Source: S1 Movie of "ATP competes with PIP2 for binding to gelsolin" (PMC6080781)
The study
Gelsolin is a protein that cuts and caps actin filaments and can bind both PIP2 and ATP. The authors use purified proteins and artificial lipid vesicles, with no cells, to ask how ATP, PIP2 and calcium affect each other's binding to gelsolin.

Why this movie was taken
It is a direct view of gelsolin and vesicles under a confocal microscope. Human gelsolin labelled with Alexa488 (5 µM at the start) is shown in red, top left; vesicles containing 1% PIP2 and filled with rhodamine590 are blue, top right; the merge is bottom left. The bottom right panel is white and carries text labels such as "+ ATP". There is no added calcium or magnesium. The vesicles sit in a flow cell, held by tissue-paper fibres, and the solution is changed during filming; the solutions used include 0.5 mM ATP and fresh labelled gelsolin (15 µM). Playback is six times real time; no clock or scale bar is visible in the frames supplied.

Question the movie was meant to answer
Where is the gelsolin signal relative to the vesicles, and does it change when the solution is changed?

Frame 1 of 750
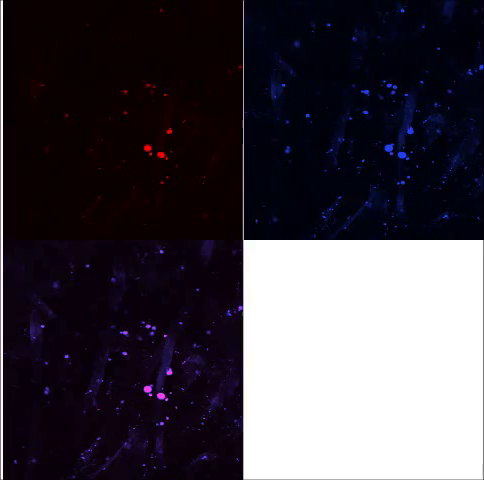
Gelsolin appears to be associated with the PIP2 vesicles before any ATP is announced. Its signal coincides with the largest, brightest vesicles, while the solution between them is nearly dark, so labelled protein is either concentrated at the vesicles or mostly absent from the bath at this display setting.

The system has three parts: gelsolin, lipid vesicles with 1% PIP2, and the solution around them. From other work, gelsolin's six domains fold into a compact form without calcium, and this form can bind ATP. Basic stretches of the protein bind the negatively charged PIP2 headgroup, which in cells helps release gelsolin from actin filament ends. ATP also carries several phosphates, so the two ligands might compete for overlapping sites or influence each other through gelsolin's shape. Changing the solution will test whether ATP alters vesicle-bound gelsolin.

The large vesicles look like filled discs in the gelsolin channel, without a resolved rim. Membrane binding should give a rim, so this could mean poor resolution or saturation, clustered membranes, protein inside, or rhodamine bleed-through. Many small vesicles show little gelsolin signal, perhaps because they carry too little to detect. Tissue fibres hold the vesicles and appear faintly, mainly in the rhodamine channel.

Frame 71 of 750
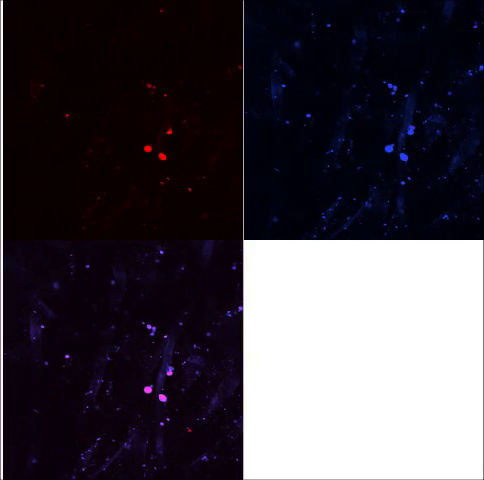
Gelsolin stays with the large vesicles while the fluid around them begins to move, so the early change is mechanical rather than a change in binding. For most of the interval the vesicles hold their places and the gelsolin signal on the largest ones stays steady. Near the end, several smaller vesicles leave, including small neighbours of the two large ones, and one large vesicle shifts and turns slightly but keeps its gelsolin. Flow has probably started in the chamber, pulling off weakly held vesicles while the fibres retain the rest. No ATP label has appeared, so these losses cannot be read as ATP releasing gelsolin.

A few spots now show gelsolin without matching rhodamine, and they do not stay put. They could be drifting vesicles caught at different positions if the channels are scanned in turn, or gelsolin aggregates, or leaked vesicles. The bath remains dark, giving no sign of released or fresh gelsolin, although small changes on the near-saturated large vesicles would be hidden.

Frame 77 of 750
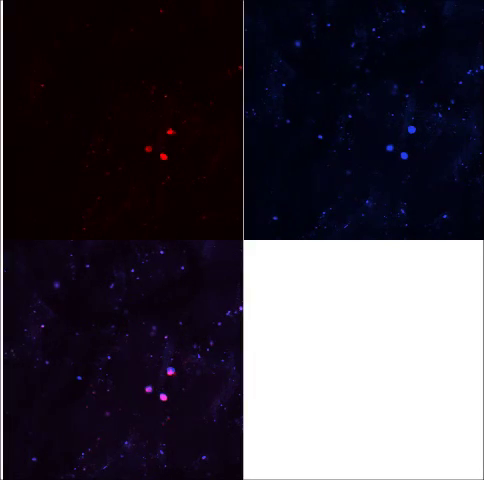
Flow or handling of the chamber is now displacing the vesicles and probably shifting the focal plane, while gelsolin stays with the three largest. The disturbance comes in two abrupt steps. First the gelsolin and rhodamine signals separate on two large vesicles, leaving gelsolin offset to one side. Then the fibre beside them fades, the small cluster above them blurs or disappears, and other small vesicles come into view.

The offset is probably vesicle movement between channel scans rather than gelsolin gathering on one side, since it is largely gone from one vesicle by the second step. This favours drifting vesicles as the source of the earlier gelsolin-only spots.

One large vesicle now has weaker gelsolin, but its rhodamine has fallen in the same proportion, by about two-fifths, so defocus or tilting explains this better than unbinding. Another looks rounder in rhodamine and gained about 40% in gelsolin at the first step, perhaps from refocusing or a newly lodged vesicle. Opposite changes on neighbours sharing one bath argue against a general change in binding. With no ATP label and a dark bath, nothing yet shows gelsolin release.

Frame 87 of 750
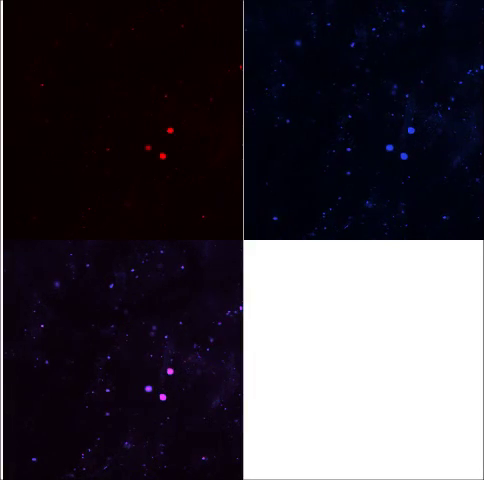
Gelsolin remains with all three large vesicles as the disturbance settles. Partway through, its signal almost vanishes from two of them while their rhodamine discs persist, then returns within a few frames, centred on the rhodamine. Loss and rebinding that fast, sparing the third vesicle and with a dark bath, is unlikely. More probably the vesicles moved or left focus between channel scans.

One small vesicle, briefly flanked by a gelsolin-only spot, then disappears, while another carrying some gelsolin appears farther along. It may be the same vesicle caught again or a new arrival, so weakly held vesicles are still moving.

The large vesicle whose rhodamine disc had seemed enlarged is again similar to its neighbours, which weakens my suggestion of a newly lodged vesicle. Another stays dimmer in gelsolin despite a comparable rhodamine disc, so defocus alone now explains it less well; it may carry less gelsolin, although rhodamine saturation limits the comparison. No ATP label has appeared.

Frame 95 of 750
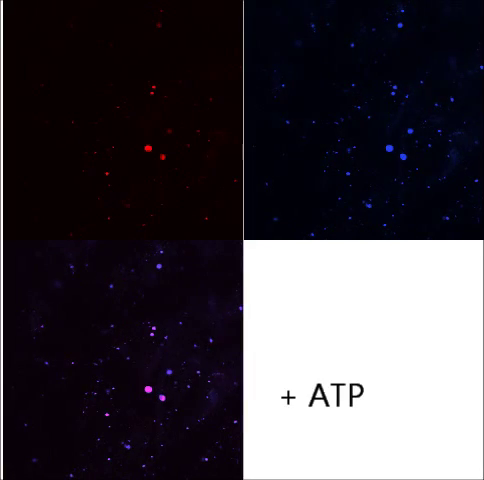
ATP is now announced, but gelsolin signal was redistributed in one abrupt step before the label, and it then began to fall on two vesicles, also before the label. In the step one large vesicle lost about 70% of its gelsolin signal and 30% of its rhodamine, while its formerly dim neighbour more than doubled in gelsolin with a small rhodamine gain. Two small vesicles above them also gained gelsolin signal, and another vesicle came into view farther up.

A solution-wide effect of ATP should push similar vesicles the same way, so these opposite changes fit a shift in focal depth or tilt better than unbinding and rebinding. This corrects my earlier suggestion that the dim vesicle carried less gelsolin: it is now the brightest.

The third large vesicle then lost nearly 40% of its gelsolin smoothly over the next few frames while its rhodamine fell by less than a tenth, and the brightest began to slip slightly. A gradual loss from a steady disc could be unbinding or bleaching. Either the solution arrived ahead of its label or this loss does not need ATP, so the baseline for judging ATP is already sloping. The bath is still dark.

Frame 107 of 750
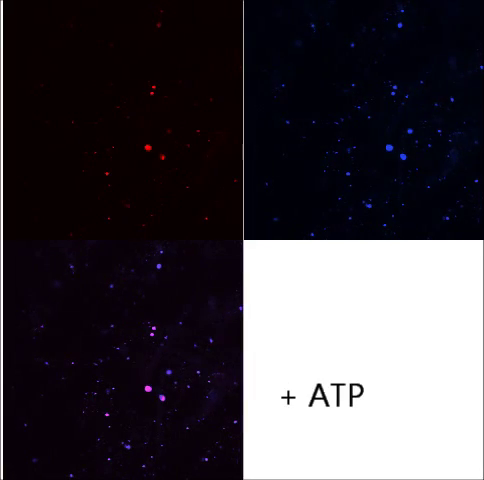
Gelsolin keeps declining on the three large vesicles early in the ATP phase, but more slowly than just before the label, and not on every vesicle. The vesicles now hold their places, so these changes are easier to interpret than the earlier jumps. The brightest vesicle and the one below it each lose nearly a fifth of their gelsolin, and the already dim one loses over a quarter. Their rhodamine falls less, by about 7 to 15%. The two small vesicles above them gain gelsolin slightly, with little rhodamine change.

This could be gelsolin leaving as ATP arrives, perhaps because ATP binding weakens its hold on PIP2. However, the decline started before the label, slows after it and spares the small pair, so it is not a clear response to ATP. Bleaching, slow focal drift or dilution by a gelsolin-free solution could do the same, and a near-saturated rhodamine signal could hide part of a matching loss. The bath stays dark, though a small release would be diluted or washed away, so ATP-driven release remains only a possibility.

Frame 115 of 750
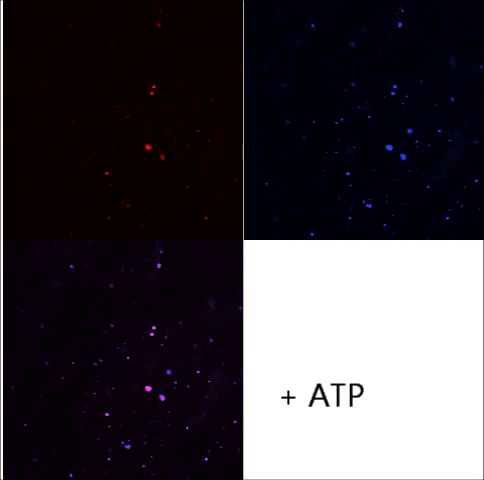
Gelsolin is still held on the large vesicles in the ATP phase, and this interval weakens the case that it had begun to leave. Midway, rhodamine almost fades from the two bright large vesicles and stays strong in the third, while a different set of small vesicles comes into view. Gelsolin meanwhile remains on all three and is fuller on the lower bright vesicle and the third. The original vesicles then return in their former places, so they did not burst or wash away; the focal plane probably shifted between channel scans.

The recovery of gelsolin signal on those two vesicles suggests that the small decline I noted earlier was largely focal rather than ATP-driven release. By the end both are dim again, the lower one slightly more than before, but many small vesicles have also weakened in rhodamine, which fits a slightly different plane. The bath stays dark. Slow release remains possible, but no loss of gelsolin can yet be separated from focus.

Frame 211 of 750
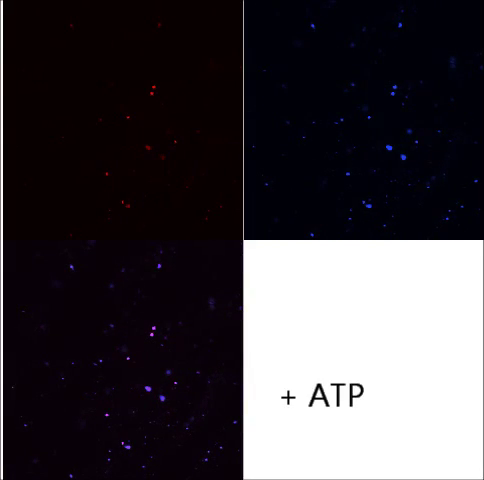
Gelsolin is now dropping on several of the large vesicles while the vesicles themselves stay put, making this the best candidate so far for release during the ATP phase. The brightest large vesicle loses over half of its gelsolin in a smooth decay within about the first third of the interval, then fades slowly. Overall it loses two-thirds while its rhodamine falls by only about 15%. Its lower neighbour and a vesicle near the top lose roughly half, with rhodamine down by about a fifth, so the vesicles have neither burst nor leaked much. That mismatch also argues against rhodamine bleed-through as the main source of their gelsolin signal.

ATP binding may be weakening gelsolin's hold on PIP2, but the response is uneven. The close pair of small vesicles loses only about a fifth, mostly late. The large vesicle in the lowest cluster gains about 40% in gelsolin over the first half while its rhodamine hardly changes, and a few small vesicles gain too. The smooth decay fits unbinding, bleaching or washout better than a jump in focus, although the gains suggest that slow drift or tilt contributes. The bath remains dark, so released protein is not directly seen.

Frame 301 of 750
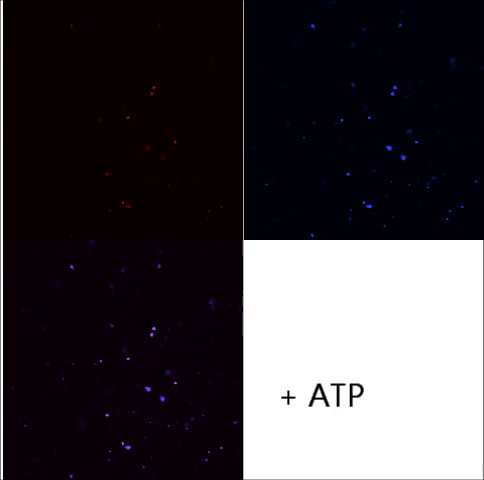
Gelsolin signal keeps declining during the ATP phase, now slowly and on more of the vesicles. The close pair of small vesicles, which had lost little, now loses about a third, as do the two neighbouring large vesicles and several other small ones. A vesicle near the top is now almost without signal. The neighbouring large vesicles stay in place with rhodamine down by about a fifth, and the pair's rhodamine falls by only a tenth, so the membranes have not visibly failed.

A gradual decline with no large jump, seen on many vesicles, fits a solution-wide cause better than the earlier focal shifts. Gelsolin may be leaving as ATP lowers its affinity for PIP2, with flow carrying it away. However, simple washout into gelsolin-free solution or Alexa488 bleaching would look much the same. The response is still uneven: the large vesicle in the lowest cluster loses only about a tenth and one small vesicle almost nothing. The top vesicle loses half of its rhodamine as well, so its dimming is probably defocus. Some gelsolin persists on many vesicles, so any release is incomplete so far.

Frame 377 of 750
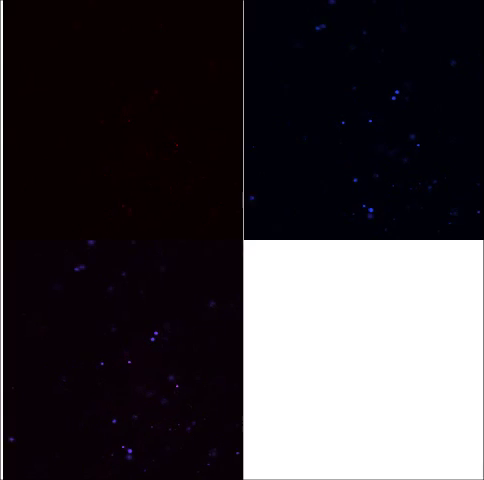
Gelsolin stays weak on the vesicles and fades only slightly for most of this interval, then nearly disappears from them in one abrupt late step. The ATP label has gone by the start, and nothing marks which solution enters next. The close pair still loses about 15% of its gelsolin before the step while its rhodamine hardly changes, so slow loss or bleaching continues without the label. Many successive frames are almost identical, so recording may also have been paused for part of the time.

The late step comes with a small shared shift of the vesicles, probably from renewed flow or handling. The two neighbouring large vesicles lose their sharp rhodamine discs, leaving only faint blurs, so their loss of gelsolin is best explained by defocus. The close pair and the large vesicle in the lowest cluster are more informative: rhodamine remains strong, but gelsolin is almost gone. Washing away loosened gelsolin could explain this, as could movement between channel scans or an unrecorded gap. One small vesicle keeps some gelsolin, so loss is incomplete.

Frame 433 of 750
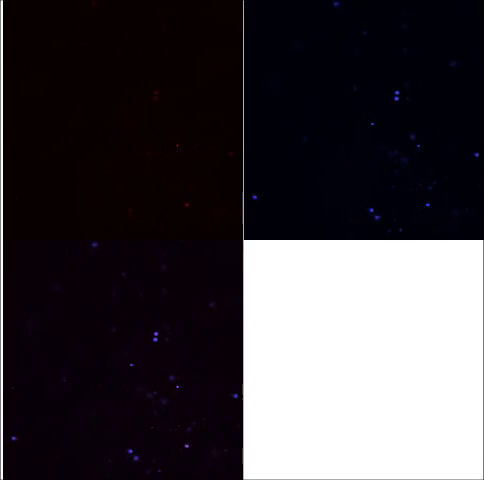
Little gelsolin remains on the vesicles, while flow keeps rearranging them without producing a clear new wave of binding. After a fairly still start, the close pair abruptly swings into line but stays together, and several weakly held vesicles disappear while others lodge. Gelsolin is now faintly detectable on both members of the pair, so some of its apparent near-complete loss in my last note was probably focus or movement between channel scans.

A strong gelsolin spot with no matching rhodamine flashes up for a few frames near the lowest cluster and is gone, most likely a drifting vesicle or an aggregate. Then a vesicle carrying both labels lodges to one side of the lowest cluster and stays, with more gelsolin than most long-held vesicles; another labelled vesicle appears later and is quickly swept off. The lodged one may have been bleached less or exposed differently to ATP and washing, so bleaching remains a rival to ATP-driven release. Fresh gelsolin could also explain it, but the dark bath and the lack of broad brightening argue against that so far.

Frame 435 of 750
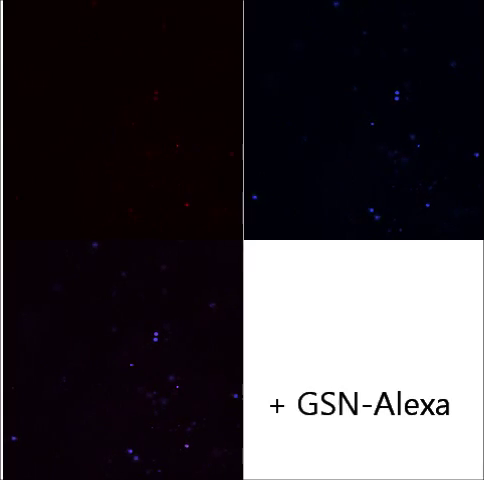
Fresh labelled gelsolin is now announced, but the vesicles have not yet responded. The close pair and the lowest cluster keep their weak gelsolin signal, the recently lodged vesicle remains the brightest, and the bath is still dark. Rhodamine-filled vesicles hold their places, so this is a usable baseline for rebinding, although the label may not mark exactly when the protein reaches them.

If PIP2 sites are free and residual ATP does not block them, gelsolin should build up on many vesicles at once, without a matching rise in rhodamine. That would show that the membranes can still bind gelsolin. It would not by itself prove that ATP caused the earlier loss, because fresh protein could also replace bleached gelsolin, and the 15 µM stock is three times the starting concentration. Brightening limited to a few vesicles would instead suggest new arrivals or a focal shift.

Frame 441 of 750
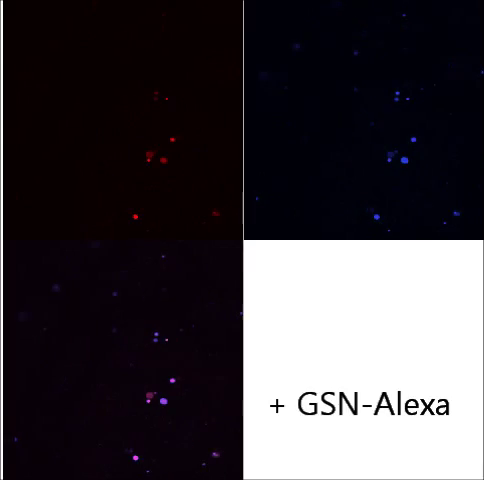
Gelsolin is back at high levels on several vesicles, as expected if the fresh protein is binding PIP2, but focus shifts in the same abrupt step. Little happens at first beyond slight fading; then blurred vesicles below the close pair sharpen into rhodamine discs carrying clear gelsolin. Two of these are probably the neighbouring large vesicles that had kept only a weak remnant while still sharp, so refocusing alone would not easily explain their gelsolin now. One has substantial gelsolin but little rhodamine, perhaps from dye leakage or a focal offset. A vesicle in the lowest cluster also gains strong gelsolin, although its rhodamine brightens too.

The close pair stays in place without clear gelsolin gain, so binding is not yet uniform; exposure may differ. The recently lodged vesicle is gone, and another labelled vesicle appears beside the pair, so arrivals contribute. The bath remains dark despite the announced protein. The jump may hide a recording gap, so binding speed cannot be judged. Rebinding is plausible, but its cause remains unresolved.

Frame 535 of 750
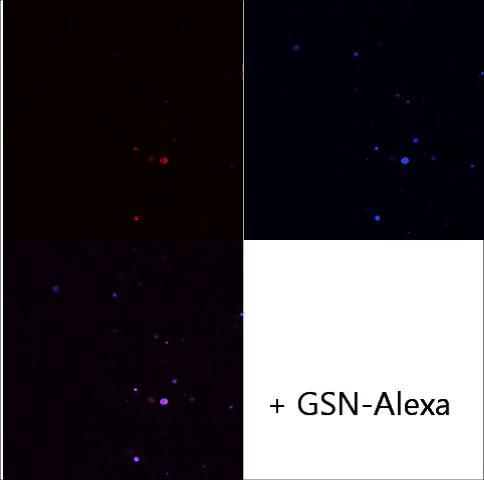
Gelsolin rises on the close pair soon after the fresh protein is announced, the clearest sign so far of rebinding. It nearly triples while the pair's rhodamine is similar to its last sharp state, so my last note was premature in calling the pair unresponsive. New gelsolin binding PIP2 fits this, although fresh protein could also replace bleached protein. The pair then blurs, losing almost all of its gelsolin but only about half of its rhodamine, so defocus can mimic unbinding.

Focus is shifting throughout this early period. Rhodamine briefly drops from the large vesicles while gelsolin stays, then gelsolin drops while rhodamine returns, and both recover. On the largest, gelsolin then forms a ring, nearly twice as bright at the edge as at the centre, around a rhodamine-filled interior. That favours gelsolin on the membrane and argues against bleed-through.

The lowest bright vesicle later loses about a third of its gelsolin with steady rhodamine and no ATP label, so bleaching or washout alone can lower the signal. The vesicle below the pair loses most of its gelsolin late as its disc shrinks. One small vesicle creeps away carrying its gelsolin, and the poorly filled vesicle keeps gelsolin with little rhodamine. The bath remains dark. Rebinding is likely but uneven.

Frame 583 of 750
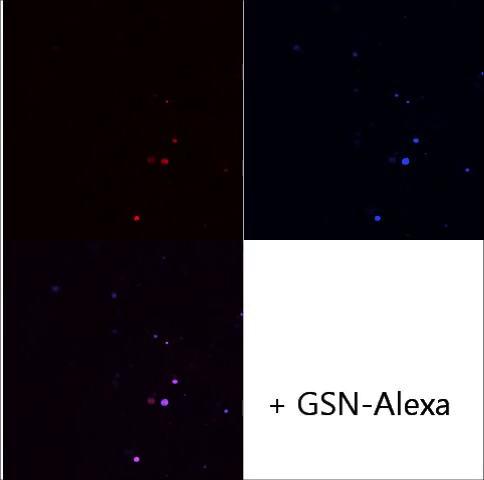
Gelsolin returns to a high level on several retained vesicles, but it does so as the focus shifts, so this interval adds little evidence for further binding. About a third of the way through, gelsolin briefly falls by two-thirds or more on the largest and the lowest bright vesicle while their rhodamine hardly drops, then returns within a few frames. Unbinding and rebinding that fast is unlikely; a focal shift or movement between channel scans explains it better.

The vesicle just above the largest dims, then sharpens in rhodamine and regains strong gelsolin, and the poorly filled neighbour becomes larger in both labels. Focus explains these too, and the first is probably the vesicle I described as losing its gelsolin, so that loss was probably not unbinding.

The lowest bright vesicle ends with about three-quarters more gelsolin than at the start and only slightly more rhodamine, then holds. Because the gain comes with the refocusing and restores an earlier level, part of its previous loss was probably focal, although added protein is possible. Gelsolin on the largest ends slightly weaker despite a steady disc.

The small vesicle creeping away from the largest carries gelsolin until the flicker and then disappears, probably swept off by flow. The bath stays dark.

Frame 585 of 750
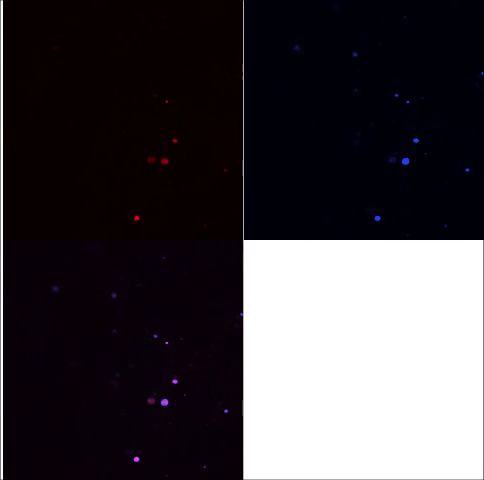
Gelsolin on the vesicles has not visibly changed; only the fresh-gelsolin label has gone. The lowest bright vesicle still carries the strongest signal, the largest vesicle and the one just above it keep theirs, and the poorly filled neighbour still shows gelsolin with little rhodamine. No vesicle moves or is lost, so nothing suggests that the solution changed at this moment, and labelled protein may still be in the chamber.

This is a useful reference state for what follows. If binding is still approaching equilibrium, gelsolin should keep rising on vesicles whose rhodamine stays steady; if the PIP2 sites open to it are already occupied, it should level off. A slow shared fall without a new solution would point to bleaching or gradual washout, and would weaken the case that ATP was needed for the earlier decline. The bath is still dark, so free gelsolin cannot be judged.

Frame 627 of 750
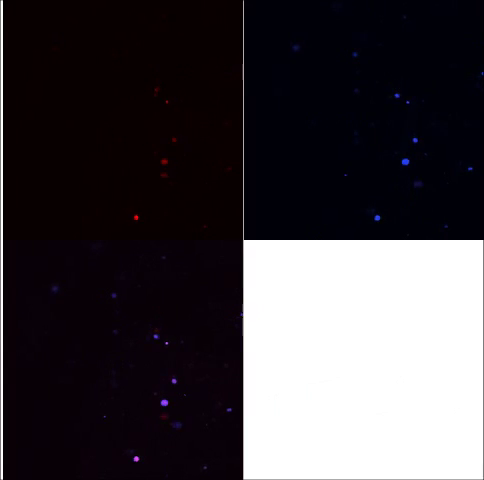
Gelsolin holds steady on the lowest bright vesicle but falls by about a third on the largest, mostly early, while that vesicle's rhodamine disc changes by less than a tenth. No solution has been announced since the fresh protein, so bleaching, slow washout or a slight tilt can evidently lower the signal without an ATP label. Because the lowest vesicle holds, the fall is not shared and may be local.

Flow meanwhile moves loosely held vesicles. The poorly filled neighbour of the largest vesicle works loose, slowly at first, then slips past below it. Its gelsolin and faint rhodamine, together while it was held, become clearly separated, with rhodamine ahead along its path. Gelsolin is probably still on the vesicle, scanned just before rhodamine. This strongly supports my earlier reading that such offsets come from motion, not protein gathering on one side.

Another vesicle drifts in beside a small one higher up, settles and shows clearer gelsolin, then loses its rhodamine, leaving a faint gelsolin trace. Departure between scans fits better than binding and dye leakage. The vesicle above the largest brightens slightly in gelsolin, then dims as its rhodamine weakens too, suggesting defocus. The bath stays dark.

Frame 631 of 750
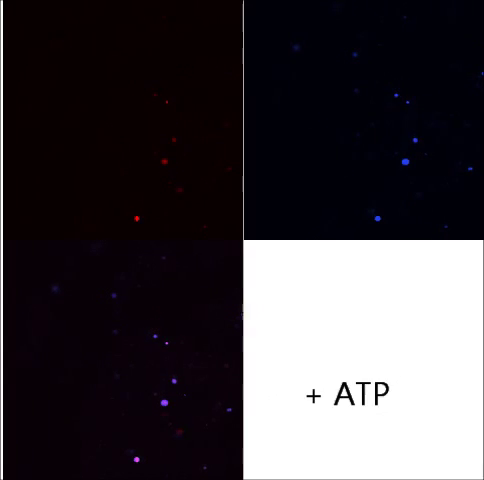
Gelsolin is still on the retained vesicles as ATP is announced for the second time, so this is the starting point for a repeat test. The lowest bright vesicle keeps its strong signal and the one above the largest is nearly unchanged. Gelsolin on the largest looks slightly narrower, too small a change to call release, and ATP may not have reached it yet.

Flow still carries loose vesicles. The one that slipped free has moved farther past the largest, keeping dim gelsolin while its rhodamine nearly vanishes, probably through motion or defocus. The faint gelsolin trace beside the upper small vesicle is gone, which fits a departing vesicle, and weak gelsolin now coincides with that vesicle's rhodamine.

The largest vesicle had already lost about a third of its gelsolin before this label, so a further fall there would be hard to credit to ATP. The lowest one was level, so a new fall on it, shared by others and with steady rhodamine, would be more telling. Washout and bleaching would remain rivals without an ATP-free rinse.

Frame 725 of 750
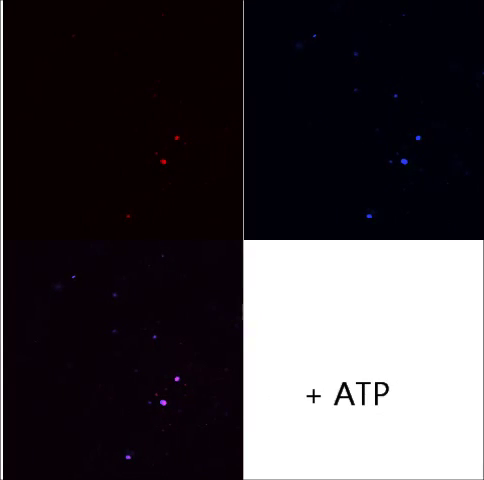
Gelsolin does not leave the vesicles together during this second ATP phase, so the repeat test does not reproduce the slow, shared decline of the first. The lowest bright vesicle loses much of its gelsolin signal within the first half and then holds. It also creeps sideways and its rhodamine disc shrinks and flattens, so tilt or defocus could explain part or all of the loss. ATP-driven release is possible there.

Two other retained vesicles go the opposite way. Gelsolin brightens on the largest, mostly late, although its rhodamine disc is no larger, and on the vesicle above it, which widens, shifts slightly and then settles as a compact disc. A drifting vesicle may have touched that one in passing. Competition by ATP alone should not raise gelsolin on them; refocusing, rotation or leftover labelled protein binding PIP2 might. ATP arrival is unverified, so this weakens, without excluding, the case for ATP-driven release. Flow meanwhile clears several loose vesicles, and the bath stays dark.

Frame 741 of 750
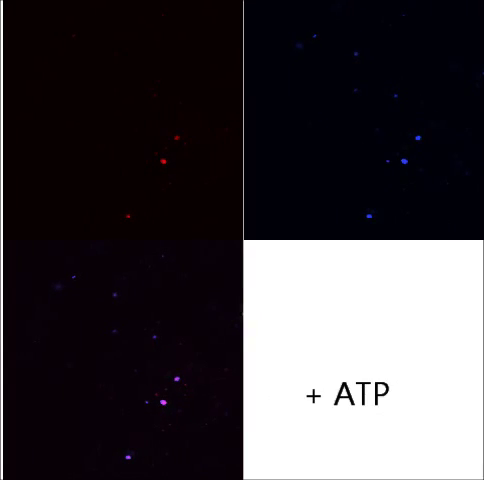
Gelsolin fades gradually, by about a fifth, on the vesicle just above the largest, which stays in place and keeps a bright rhodamine disc. This reverses some of the brightening I noted earlier in this ATP phase and is compatible with ATP weakening gelsolin's hold on PIP2. The other two retained vesicles do not follow. The largest, only a short distance away, keeps a strong, compact gelsolin signal although its rhodamine falls by about 15%, and the lowest bright one recovers about 30% in gelsolin while its rhodamine is steady. A shared solution should push all three the same way, so local tilt, focus or uneven exposure remain likely alternatives, and some of the lowest vesicle's earlier loss was probably not release.

A small vesicle creeps steadily away from the largest as its rhodamine sharpens, yet it shows no clear gelsolin. It probably drifts into focus, with too little bound protein to detect. A faint gelsolin spot between it and the largest also weakens. The bath is still dark. With the movie almost over, gelsolin persists on several vesicles in labelled ATP, so any release is incomplete and uneven.

